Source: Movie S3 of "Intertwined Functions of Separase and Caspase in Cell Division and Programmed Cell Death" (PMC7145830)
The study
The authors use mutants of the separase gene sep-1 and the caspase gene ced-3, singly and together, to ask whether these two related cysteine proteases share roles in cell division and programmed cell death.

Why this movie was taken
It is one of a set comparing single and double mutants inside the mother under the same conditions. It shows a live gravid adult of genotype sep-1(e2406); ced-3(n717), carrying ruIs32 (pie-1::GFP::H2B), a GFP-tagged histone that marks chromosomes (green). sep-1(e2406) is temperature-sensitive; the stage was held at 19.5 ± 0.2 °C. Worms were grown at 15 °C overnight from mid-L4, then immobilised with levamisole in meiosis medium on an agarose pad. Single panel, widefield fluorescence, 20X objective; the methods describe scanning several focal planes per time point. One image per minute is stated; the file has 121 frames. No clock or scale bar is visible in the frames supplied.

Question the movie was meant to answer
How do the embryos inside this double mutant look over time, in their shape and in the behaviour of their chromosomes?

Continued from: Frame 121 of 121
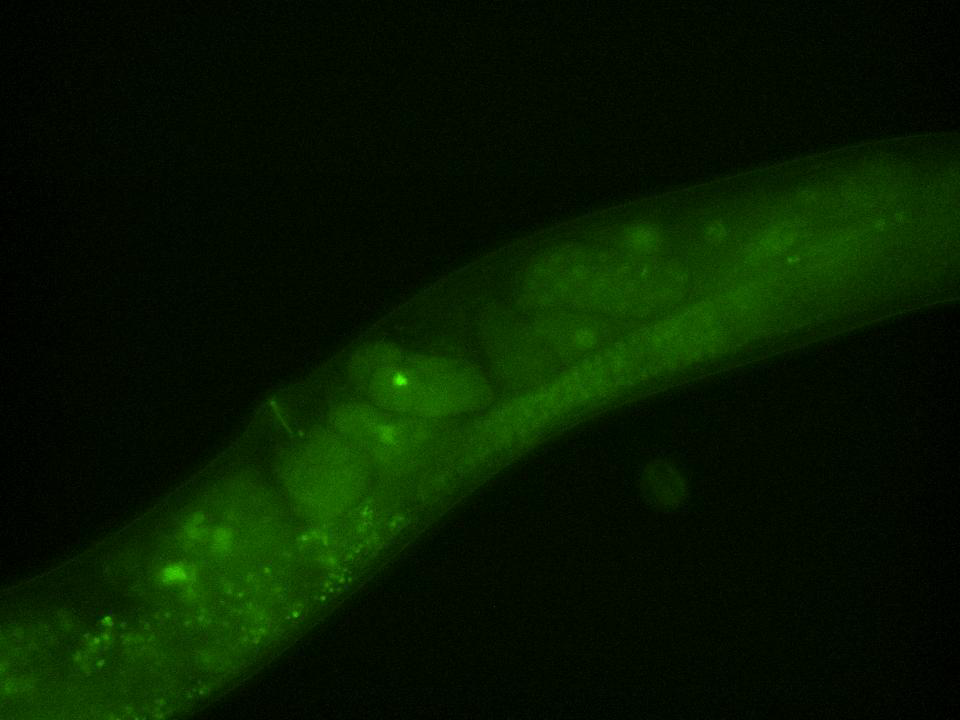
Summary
The uterus holds fertilised embryos that should divide inside firm eggshells, with separase cutting cohesin at each anaphase. In this double mutant, neighbours behave very differently.

The elongated embryo keeps its GFP::H2B in one mass throughout. A lobe stands out from about 2 to 9 min and is gone by 12. A groove opens at about 37 min, relaxes by about 63, and leaves a notch and a vulva-facing lobe that persist to the end without closing. The chromatin is coarse at about 10–20, 60–68 and from 108 min, smooth in between, and collapses into a compact body at about 117. The cell cycle therefore probably runs on, about every 48 min, without chromosome separation.

The embryo nearest the oocytes enters mitosis at about 9 min and separates chromosomes from about 14, 34–35, 56–61 and 82–90 min, reaching at least fifteen nuclei; a fifth round has begun by the end. Residual SEP-1 activity could explain this success. An embryo well beyond the vulva also separates chromosomes, at about 21 and 65–68 min. The embryo just beyond the vulva instead condenses and re-forms joined lumps.

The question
The movie answers partly. Shapes range from a smooth oval to an elongated, lobed embryo. In the elongated embryo, chromatin condenses and decondenses but never visibly parts (frames 1, 15, 48, 81, 121). Its neighbour divides repeatedly (frames 15, 30, 48, 65, 84, 99), so the defect is severe but not uniform. Just beyond the vulva, clustered nuclei condense and string out, re-form lumps, become threads, then lumps again (frames 30, 65, 81, 99, 114). Shifting focal planes leave nuclear counts and groove closure uncertain, and neither eggshell nor membrane is labelled. Either single mutant, filmed the same way, holds rows of compact embryos with cleanly dividing nuclei, so losing CED-3 probably worsens the sep-1 defect, but one mother per genotype is thin evidence. No apoptosis can be judged here.

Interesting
1. The elongated "embryo" could instead be an unfertilised oocyte cycling without division, which would also explain its single bright mass and soft shape. It shows no bright polar-body spots like those at the ends of single-mutant embryos, which would fit this or failed meiosis. Confidence is low to moderate. Labelled sperm, centrosomes and eggshell would distinguish the causes.

2. Its second groove opens while the chromatin is smooth and relaxes as the chromatin coarsens, so it does not look like cytokinesis after a failed anaphase. Cortical contraction outside mitosis, as in normal pseudocleavage, is one possibility; confidence is low to moderate. In other work e2406 alone mainly impairs cortical granule release rather than segregation (PMC5919728), so a soft shell could let the cortex deform. Confocal imaging of myosin, membrane, tubulin and histone together would test this, with cohesin labelling to ask whether it persists.

3. No ovulation is visible in two hours. The oocyte nucleus stays round for most of the movie, then shifts and becomes oval. Single mutants under the same mounting ovulate several times in two hours, so levamisole alone is unlikely to be the cause. I am fairly confident of the absence but not of its cause: few sperm, a crowded uterus or the mutations could contribute. Sperm counts and more double-mutant mothers would help.

